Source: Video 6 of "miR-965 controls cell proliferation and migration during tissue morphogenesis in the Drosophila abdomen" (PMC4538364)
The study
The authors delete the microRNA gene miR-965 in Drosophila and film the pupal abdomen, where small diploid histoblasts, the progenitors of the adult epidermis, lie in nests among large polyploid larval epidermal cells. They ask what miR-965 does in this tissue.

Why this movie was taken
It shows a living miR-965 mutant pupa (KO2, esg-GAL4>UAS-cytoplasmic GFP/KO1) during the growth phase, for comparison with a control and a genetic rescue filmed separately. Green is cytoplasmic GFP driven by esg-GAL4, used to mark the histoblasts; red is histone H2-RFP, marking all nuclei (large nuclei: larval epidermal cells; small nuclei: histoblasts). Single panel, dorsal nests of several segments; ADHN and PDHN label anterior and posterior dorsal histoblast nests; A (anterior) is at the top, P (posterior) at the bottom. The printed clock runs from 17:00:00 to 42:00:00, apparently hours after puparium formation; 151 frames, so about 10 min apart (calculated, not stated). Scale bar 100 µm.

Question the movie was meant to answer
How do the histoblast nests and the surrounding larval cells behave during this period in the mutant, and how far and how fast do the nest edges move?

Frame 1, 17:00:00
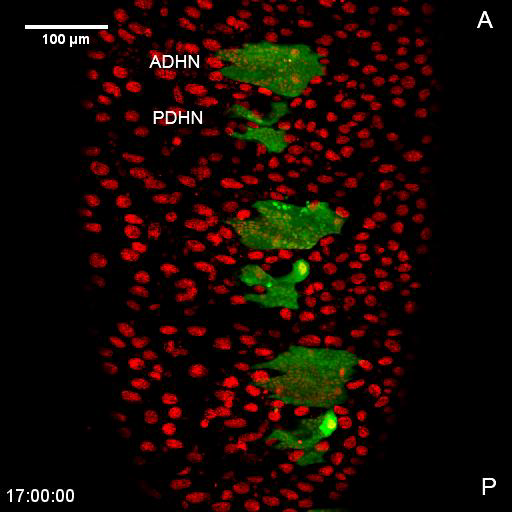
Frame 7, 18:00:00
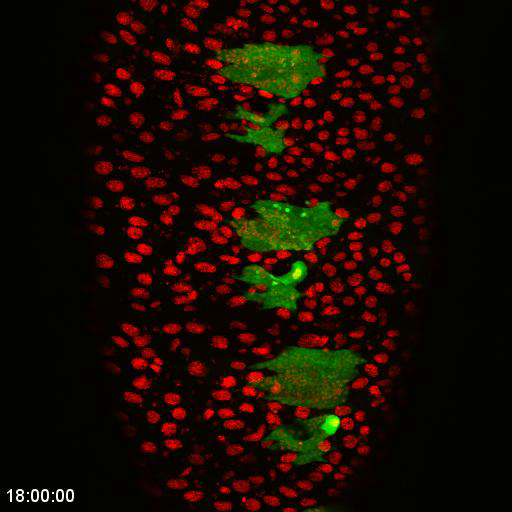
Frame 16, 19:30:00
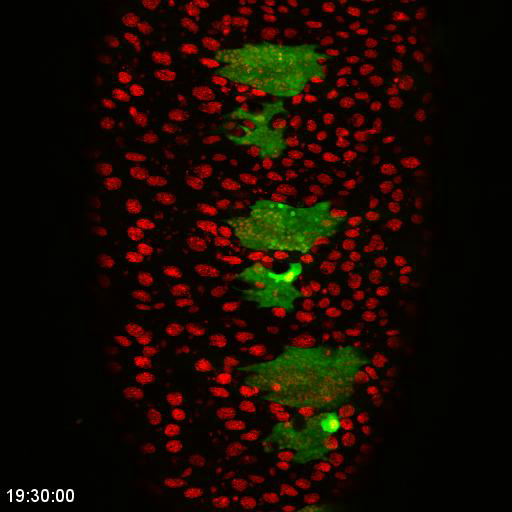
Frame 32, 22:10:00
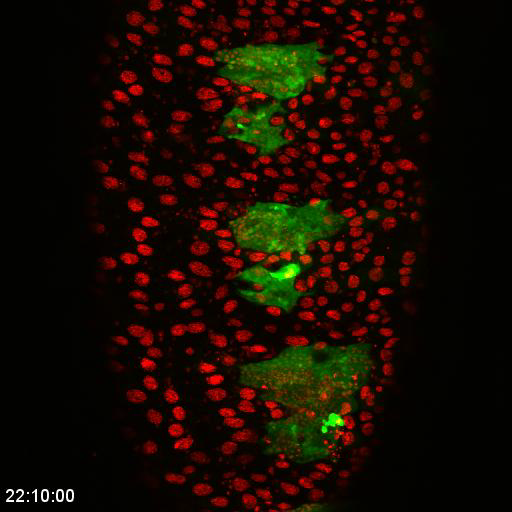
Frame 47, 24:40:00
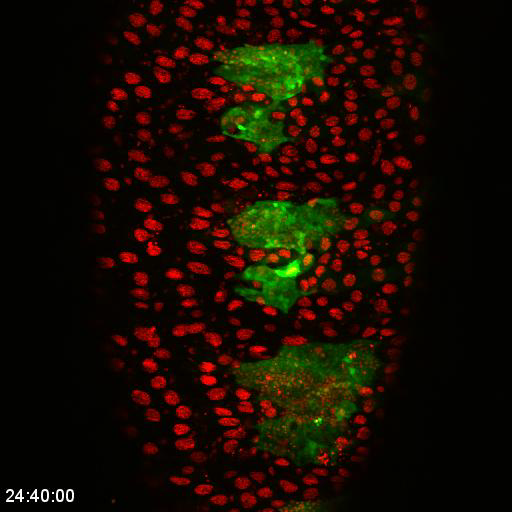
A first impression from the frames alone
One mutant segment replaces its larval cells while its two neighbours stall, and its anterior nest already looks different at 17 h. Seen: the most posterior segment merges its nests by about frame 47 and spreads to frame 151. The two segments anterior to it still have large seam nuclei and nearly static outer edges at 42 h. At frame 1 the anterior nest of the future leader already has dimmer esg-GFP and a more evident lattice of tiny nuclei. The other two anterior nests are brighter, with scattered bright puncta. Established: Hox identity varies along the abdomen. Inference: without miR-965 the handover may behave as a threshold, so a segment either starts or stalls, with segment identity, histoblast number or starting esg level setting the side. Depth and body curvature could explain part of the GFP difference.

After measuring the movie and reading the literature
One mutant fly segment replaces larval skin sooner
In one filmed fly pupa lacking miR-965, adult skin cells of the rearmost of three fully visible segments spread slowly and replace larval cells while the two in front barely advance; the paper already shows this contrast and charts how often each segment fails.

What could not be tested comes first. There is one mutant pupa of this stage, so neither the cause of the contrast nor any prediction across animals can be tested. Cell number, a constitutive reporter and Hox levels were not available.

In the fly pupa, nests of small histoblasts spread and replace large larval skin cells. In this miR-965 mutant the three complete segments do so unequally: 1 of 3 spreads. Between 23 and 38 h the dorsal edge of the posterior segment's anterior nest advances at 4.2 µm/h, against 1.0 and 0.8 in the front and middle segments. Larval nuclei, seen independently in red, retreat at a similar rate before it and hold before the others. Large nuclei nearly disappear from its seam but remain in the other two.

Two measurements narrow the claim. The 'leading' segment moves at only a quarter to a third of the control's 13-17 µm/h. The middle segment spreads laterally, where large nuclei fall from 17 to 8. This looks graded, and disfavours a rule that segments either start or stall.

The early difference is real but modest. At 17:10 the posterior nest's median GFP is about 20% lower, its total only 10-14% lower, and its area 7-9% larger. Over the next five hours its total stays level while area rises 25% and median falls 22%: the signal is spread thinner. The initial deficit itself is unexplained. Bright puncta distinguish only the middle nest, and a denser nuclear lattice could not be established. Depth seems unlikely from the red signal but is not excluded.

GFP falls in 6 of 6 control and rescue nests as they expand, and another paper reports that esg-GAL4 fades later. The leader is already moving when filming starts. In control and rescue, dimmer nests are not consistently faster, which counts against GFP as a predictor.

Segment identity may contribute: adult gaps concentrate in the third segment and fall behind it, yet the second is almost spared. In the one string-overexpression movie the front segment leads instead. Control and rescue segments advance together.

The paper prints what appears to be this pupa in Figure 3B, where the contrast is plain, plots wide scatter in nest speed and gap frequency per segment, and calls the phenotype a delay. What it leaves unsaid, in the passages I read, is the within-pupa contrast and the early GFP. The finding is real but largely on display already; its threshold reading is disfavoured and its cause untested.

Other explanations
Rivals can act together, so likelihoods need not sum to one.

1. Segment identity (Hox) contributes, posterior being milder: about 40%, not tested here. For: gaps in affected adults about 65% in the 3rd, 13% in the 4th, 5% in the 5th, 1-2% in the 6th segment (n = 200 flies per legend); abd-A is needed for histoblast proliferation and larval-cell removal. Against: only about 1% in the 2nd, so no simple gradient; 3rd and 4th segment speeds have similar means; in the esg>string movie the front segment leads (1 of 1); in control the posterior is slowest, 13.0 against 16.6 µm/h.

2. Threshold, a segment either starts or stalls: about 7%. For: 4th-segment mutant speeds leave a gap between about 8.5 and 14 µm/h. Against: the 'started' segment moves at only 4.2 µm/h, a quarter to a third of control, inside the slow cluster; 3rd-segment speeds look continuous; the middle segment spreads laterally.

3. Starting histoblast number sets severity: about 15%. Leader's nest area is 7-9% larger; cell counts unresolved.

4. Depth or curvature explains the dim GFP: about 15%. Against: larval nuclei near that nest are not dimmer in red (146 against 132 and 127), and red inside the nest is higher (38 against 33 and 30). For: red is not a full correction for green attenuation, and a 10-14% deficit is small.

5. Drift, bleaching or splicing causes the unequal spread: under 3%. No duplicate frames, stable red mean, neighbours static in the same field.

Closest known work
PMC4538364 (source, opened by passages): same contrast in Fig 3B, adult gaps per segment, speed scatter. Left over: within-pupa numbers and the early GFP comparison.

PMC4207640 (opened by passages): the nearest other paper; abd-A in A2-A7 drives histoblast proliferation and larval-cell elimination, with uneven levels between segments, and esg-GAL4 fades after early pupa. It does not concern miR-965 or variable neighbours.

PMC3415437 (abstract opening only): fewer histoblasts in male A7 under Hox and sex control; different segment and cause.

PMC8967408 and PMC2672598 (abstract openings only): normal growth control of histoblasts; no segment contrast in the openings.

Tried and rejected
Frame-1 intensities: different display scaling from frame 2 on. Histoblast peak counts and red power spectra: suggestive densities, but inconsistent spacing within one nest. GFP edge after about 38 h in control and leader: GFP falls below threshold and the edge appears to retreat. Video 9 edge speeds: scattered green larval cells break the threshold, so judged by eye. Bottom extents in a check are clipped by band limits and unused. Large nuclei in dorsal windows change too little to inform. Dimness as a predictor in control and rescue: no consistent relation.

